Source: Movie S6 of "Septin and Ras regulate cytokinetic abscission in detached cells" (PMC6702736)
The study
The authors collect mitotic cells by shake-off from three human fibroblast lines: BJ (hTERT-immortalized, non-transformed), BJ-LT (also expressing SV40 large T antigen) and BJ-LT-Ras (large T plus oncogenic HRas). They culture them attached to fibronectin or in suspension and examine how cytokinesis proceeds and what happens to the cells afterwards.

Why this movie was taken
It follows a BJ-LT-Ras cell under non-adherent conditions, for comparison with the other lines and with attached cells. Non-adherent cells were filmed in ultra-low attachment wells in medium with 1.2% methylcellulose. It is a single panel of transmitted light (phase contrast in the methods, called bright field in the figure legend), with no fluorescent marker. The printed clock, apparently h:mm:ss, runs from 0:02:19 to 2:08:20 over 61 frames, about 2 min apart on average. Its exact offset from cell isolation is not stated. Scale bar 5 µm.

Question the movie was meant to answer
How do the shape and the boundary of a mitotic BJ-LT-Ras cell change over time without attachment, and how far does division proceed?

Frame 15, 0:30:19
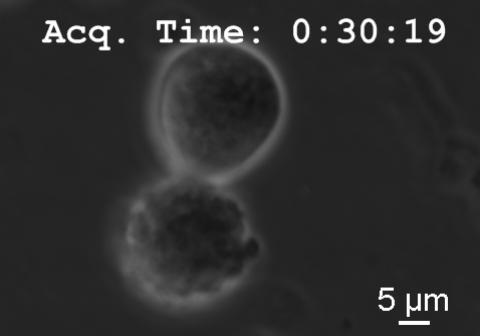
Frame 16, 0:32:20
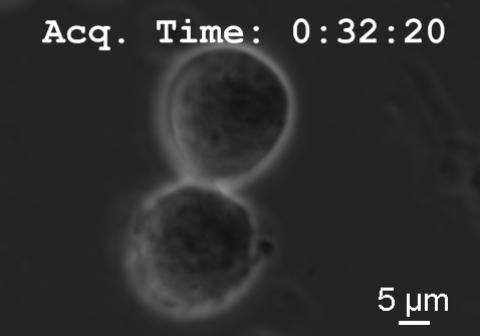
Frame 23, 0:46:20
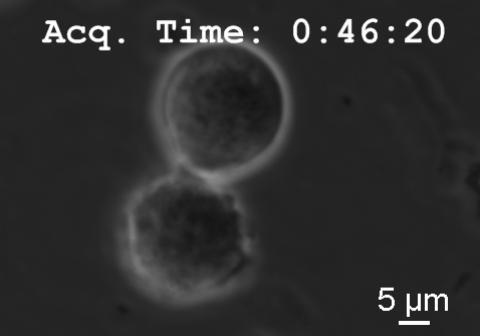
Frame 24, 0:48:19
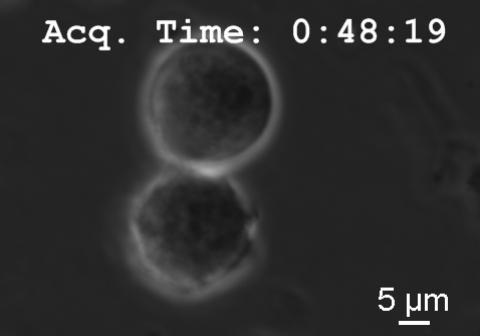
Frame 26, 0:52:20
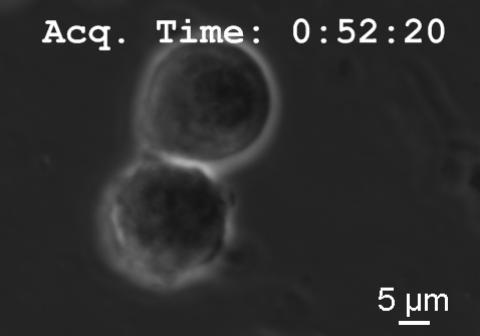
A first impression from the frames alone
The furrow may have stalled as a persistent neck a few micrometres wide instead of closing to a thin midbody bridge. Frames: at 0:28-0:36 the smoother daughter is a teardrop tapering into the sister through a neck last measurable at about 6-7 µm. From 1:56 to 2:06 it takes almost the same teardrop shape, with straight converging flanks and a grey path about 3-4 µm wide interrupting the bright seam. In between, a halo or overlap hides the junction. Inference: the late view may simply re-expose a neck that never closed to midbody width, so ingression would be partial and stable for about 90 minutes with neither regression nor abscission. Knowledge: suspended non-transformed BJ fibroblasts are reported to keep furrows averaging about 5 µm an hour after isolation (PMC5058720), so the transformed cell may share that arrest. This competes with the reading of near-full ingression. Local adhesion or overlap of two already separate cells remains possible.

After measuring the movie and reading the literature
Daughter-cell junction briefly reopens; stalled wide neck unproven
In one floating Ras-transformed fibroblast, the furrow narrows to a bright line by about half an hour and a narrow grey gap shows in that line for about ten minutes near the end before closing again; the film cannot tell a thin leftover bridge from simple stickiness, and it does not show a furrow stalled several micrometres wide.

This file cannot show whether cytoplasm connects the two daughters: there is no membrane, midbody or dye marker, and only one cell. The question it can address is whether the furrow visibly stalled at a few micrometres.

It did not visibly stall. The dark corridor between the halos shrinks from 14.8 µm to 6.3 µm by clock 0:20. A band across the junction finds 3.7 µm at 0:26 and none at 0:28. No dim corridor is found in 32 of 32 frames from 0:28 to 1:36. The reader's 6-7 µm belongs to about 0:20. Halos could still hide a small or out-of-plane neck.

The late change is real. From about 1:56 the smoother daughter again tapers to a point, and the seam is interrupted in 5 of 5 frames 56-60, by 1.6-3.5 µm, or 0.65-1.4 µm at a stricter threshold. It is closed at frame 61. A gap of 1.5 µm or more occurs in 5 of the 6 frames with the largest apparent separation and 1 of 42 others. That fits a junction exposed by movement, but it is one episode. Frames 54 and 55 break the rule, the seam had been weakening since about frame 46, and a granule lies beside the gap. That the early and late structures are the same is inference.

Other movies limit the reading. In attached S2 a bright seam is seen while the sisters are still bridged, so a seam proves neither arrest nor abscission. In re-plated S8 the one pair shows no wide neck, but a thin strand of about 0.6-1.1 µm spans the opening cells, either a bridge remnant or a retraction fibre. In suspended S7 the cleft fades in about 8 of 21 frames by eye, which could be rotation, overlap or relaxation. Suspended BJ in S3 keeps an open waist without a seam.

The authors say a narrow bridge could not be excluded from their movies and turn to population tests: ALIX at the midbody in 77% at 1 h, septin lost in 80% at 3 h, rapid separation after re-plating. Their last Fig. 2c panel resembles closed frame 61. Suspended BJ cells arrest near 5 µm in print, and the masking of a retained midbody by daughters pressing together is also known.

Verdict: late gap and teardrop confirmed in one cell; early width mis-timed; a stalled wide neck not supported (about 0.12). A thin link (0.38) or adhesion (0.35) is more likely, and these cannot be separated here.

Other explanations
1. Stalled neck a few micrometres wide for about 90 min (first reader): about 0.12. For: similar teardrop before and after; suspended BJ cells average about 5 µm at 60 and 120 min; a neck out of the plane of view would be hidden. Against: no plateau seen; no dim corridor in 32 of 32 frames 14-45; closed at frame 61; the late gap is at most 3.5 µm in projection; BJ in S3 (1 cell) keeps an open waist with no seam.
2. Separate cells held by adhesion: about 0.35 (part of the best account). For: 80% of the line lack bridge septin at 3 h and about 78% are mono-nucleated after re-plating. Against: the one-point taper looks tethered, though adhesion can do this; population data do not decide this cell.
3. Partial furrow relaxation giving a new path: about 0.05. For: in S7 the cleft is hard to see in about 8 of 21 frames by eye (2-4, 10-14), which could be relaxation, rotation or overlap. Against, in S6: the path closes again within one frame interval and apparent separation rises.
4. Focus change or granule over the seam alone: about 0.10. For: granule beside the gap, seam fading over frames 46-54. Against: the cell outline also changes shape in frames 55-60.

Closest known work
Nearest: PMC6702736 (source, opened): same cell; says a narrow bridge cannot be excluded. Left as new: only the brief late gap and its size in one cell.
PMC5058720 (opened, passages): BJ furrow width falls from 15 to about 5 µm at 60 min in suspension and is unchanged at 120 min, versus 2 then 1 µm attached. Same quantity, non-transformed cells.
PMC5823655 (opened, passages): suspended BJ cells keep a septin-held bridge, later broken by tension after re-adhesion. Same kind of persistent link, different line.
PMC3741384 (opened, passages): in lines other than GD25, unseparated daughters quickly press together in suspension so that a retained midbody is hard to judge. Same ambiguity. It cites Thullberg 2007 (not opened) on H-RasV12.
PMC12191188 (opened, passages): mesenchymal stem cells complete cytokinesis in suspension, judged by re-plating; different cells.

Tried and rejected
Pair-mask chord width and polar seam kymograph: dominated by halo, and the lower cell was lost in many frames from 43 on. Automatic corridor after frame 10: locked onto off-axis slivers. S7 waist ratio: 0.83-0.98 in 21 frames, halo included, so not a neck width. Kept: ridge tracing with hand-placed ends and circle fits with a junction band, frames 13-61. The band method finds the visible open neck at frame 13, its positive check. The two methods disagree on gap size (0.65-1.4 against 1.6-3.5 µm) because thresholds differ.

